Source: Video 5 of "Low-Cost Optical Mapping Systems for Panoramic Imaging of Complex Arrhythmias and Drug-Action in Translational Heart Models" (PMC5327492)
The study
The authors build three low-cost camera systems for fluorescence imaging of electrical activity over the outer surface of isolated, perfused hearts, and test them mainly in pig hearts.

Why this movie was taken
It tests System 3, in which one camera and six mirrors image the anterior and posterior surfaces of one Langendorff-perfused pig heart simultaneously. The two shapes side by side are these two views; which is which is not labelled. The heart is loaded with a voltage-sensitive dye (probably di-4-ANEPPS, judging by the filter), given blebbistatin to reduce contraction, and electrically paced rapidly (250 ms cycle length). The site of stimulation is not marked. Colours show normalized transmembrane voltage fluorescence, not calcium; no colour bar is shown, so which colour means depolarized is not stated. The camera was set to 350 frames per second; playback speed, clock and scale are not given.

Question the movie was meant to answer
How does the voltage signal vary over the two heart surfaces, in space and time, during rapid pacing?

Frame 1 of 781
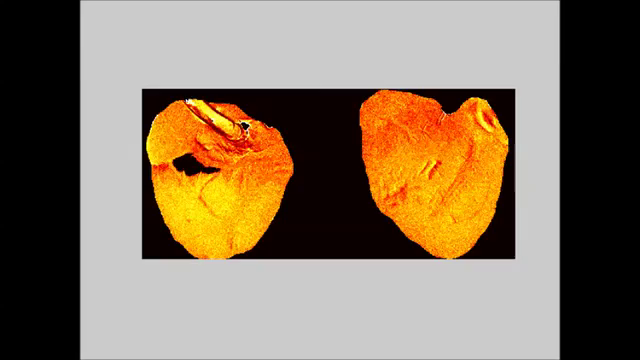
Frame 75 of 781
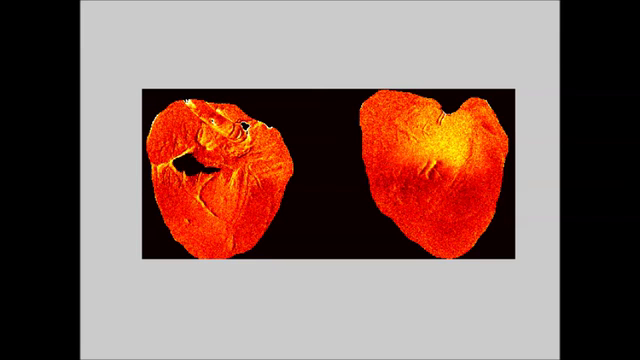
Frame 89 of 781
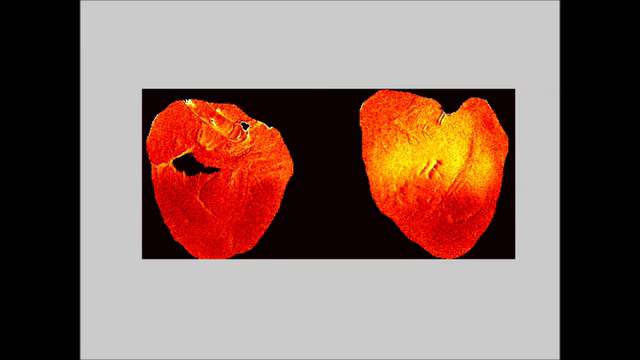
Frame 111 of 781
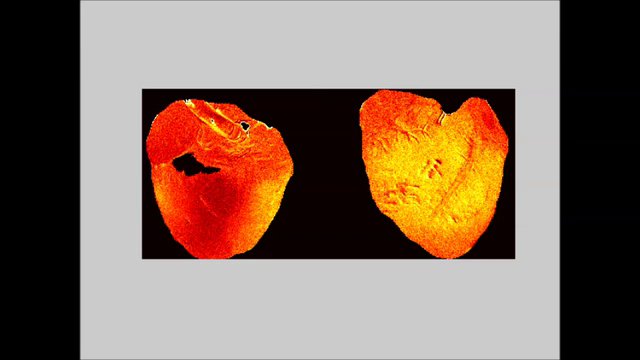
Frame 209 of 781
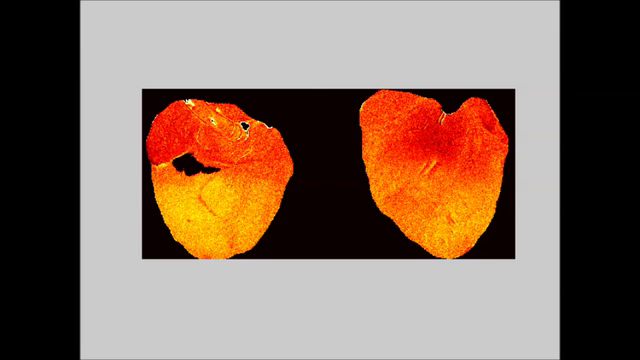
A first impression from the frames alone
The presumed atrium returns at one preferred ventricular phase after each pause, in a mixed sequence rather than simple 3:2. Frames: the lobe in frame 1 (bright outer margin, lower inner part, dark strip at the groove, bright tube with dark edges) closely matches a state between frames 335 and 357. If notch upstrokes are 175 frames apart, frame 1 lies about 128 frames after an unseen upstroke, and frame 351 lies about 128 frames after the upstroke at 223. The pre-movie atrial wave therefore probably had the same short delay as the one near 246. The sequence over six ventricular beats reads: short delay (inferred), no wave, short delay (about 246), longer delay (about 455), no wave, apparent short-delay start (about 773). Inference: the return to one phase after pauses favours coupling to the ventricle over free dissociation. However, a short-delay beat followed directly by a drop does not fit stable 3:2 Wenckebach; it fits variable 2:1 and 3:2 backward conduction, or a reset atrial rhythm. The notes did not use frame 1 to test their 3:2 idea.

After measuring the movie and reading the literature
Atria follow a racing ventricle but skip beats
In one pig heart whose ventricles were paced every 250 ms, the atria fired on only some beats, spreading from low at the back of the heart, and returned to nearly the same timing after the single pause filmed from start to end, which fits ordinary backward conduction with dropped beats but does not exclude an independent low atrial rhythm.

First, what is missing: no electrogram, no change of pacing rate and no ablation, so the route of conduction is untested. Only one pause is filmed from start to end.

The ventricles of this pig heart are driven steadily. Activation starts at the anterior notch and repeats every 175-176 file frames, about 250 ms. The lobe above the groove is atrium: Figure 8 labels that view posterior and dashes off the atria.

The atria skip beats. Waves follow three of five filmed ventricular upstrokes and clearly not the other two. Both complete waves start low and centrally at the posterior groove, then cross the left lobe and reach the anterior appendages. The second is nearly a rigid copy of the first, 209-214 frames later in six of seven regions. Its extra 49 ms is therefore gained before the atrium, as a tiring junction would do. After the pause, the next wave starts 530.5-532.5 frames after the first in four of four basal regions; three ventricular cycles are 526.5. The return to phase is real, once.

Frame 1 is softer evidence. An exact 3:2 repeat fails badly, as the reader suspected. But the inferred delay is 48-64 frames across four templates, between the filmed 42 and 75.5. It is nearer the short beat without matching it, and its predecessor is unseen. Repeating 3:2 with unequal delays remains possible, so a mixed sequence is not established.

The reader's delay also needs correcting. An apparent 29 ms is too short for the node. In Video 1, another heart paced at 400 ms, the atria answer five of five beats about 213 ms after the earliest ventricle. By inference, each wave here answers the preceding beat, at about 279 and then 327 ms.

Video 6 speaks against certainty. In fibrillation, what appears to be the same heart (outline overlap 0.996) fires its atria three times from the same low region: a pair, then a pause. That fits irregular backward conduction, but equally a low atrial rhythm of its own. I put backward conduction at 65% and an independent rhythm at 25%.

The paper does not describe or plot this; Figure 4 stops before the atria fire. Mixed 2:1 and Wenckebach conduction is long known, the nearest opened paper being PMC13544948. What is left is a single optical example in one heart, useful mainly as a reminder that atria in such recordings keep their own timing. Longer raw recordings with atrial and His electrograms, then AV-node ablation, would settle it.

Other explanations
1. Independent or reset low atrial/junctional rhythm, about 25%. For: 3 of 3 fibrillation waves start in the same region; intervals of about 232 and 406 frames resemble 210 and about 322 under pacing. Against: uneven cycles; phase return in 1 of 1 pauses; 1:1 locking in Video 1 (different heart, so indirect).
2. Direct atrial capture by the stimulus with latency and failures, about 5%. For: 29 ms apparent delay; atrial repolarisation nearly fills a cycle. Against: first ventricular site is the anterior notch, yet anterior appendages fire last and the posterior groove first in 2 of 2 complete waves; similar waves in fibrillation.
3. Strictly repeating 3:2 with identical delays, about 3%. Against: 525-frame misfit. 3:2 with unequal second-beat delays is NOT excluded; it is counted within the leading explanation, so the 'mixed 2:1 and 3:2' order is not established.
4. Sinus rhythm, about 1%. Against: cycle and low origin.
5. Motion, glare or normalisation artefact, about 1% for the atrial waves. Against: propagation, sharp upstroke, 3 clear rises against 2 flat cycles. Tube and creases are largely motion/glare, out of step, so tube brightness and groove strip in frame 1 are weak evidence.

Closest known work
Nearest opened: PMC13544948 (by keyword). It states that ventriculoatrial ratios of 1:1, 2:1, 3:2 and 4:3 are known in AV nodal re-entrant tachycardia, and shows drift from 2:1 through 3:2 to 1:1. Same: variable ratios with lengthening delay. Differs: human, re-entry, dropped ventricular rather than atrial beats.
PMC11604727 (by keyword): 2:1 block may occur with intermittent type I sequences. Differs: forward conduction, terminology.
PMC6393571 (full): alternating Wenckebach explains varying 2:1 and 4:1. Differs: human flutter, forward.
PMC7252768 (opening only, a check, not opened): backward conduction tested by ventricular pacing in patients.
PMC4070392 (opening only, a check, not opened): optical timing, AV delay grows at shorter cycles; rabbit, forward.
Left as new: only an optical surface example, in one pig heart, of skipped atrial waves with a lengthened delay under ventricular pacing. None found in eight searches (26-28 in part overlapping); open-access titles and abstracts only, so absence is not shown.

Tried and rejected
Exact 350- and 525-frame repeats of the opening decay: both misfit. Decay-shape proof that the pre-movie beat followed a pause: dropped, as it depends on region and baseline. Lobe alignment for the last wave: meaningless, lobe not fired. Tube and groove strip as markers: out of step. Fibrillation intervals against the pacing cycle: remainders of about 55-59 frames, no lock expected or found. Video 4: atrial strip mixed with ventricle. Video 3: no separable atrium. A check ended in a memory error after the traces; the movie-wide repeated-frame list was lost, though a check found only the first pair nearly identical among kept frames.

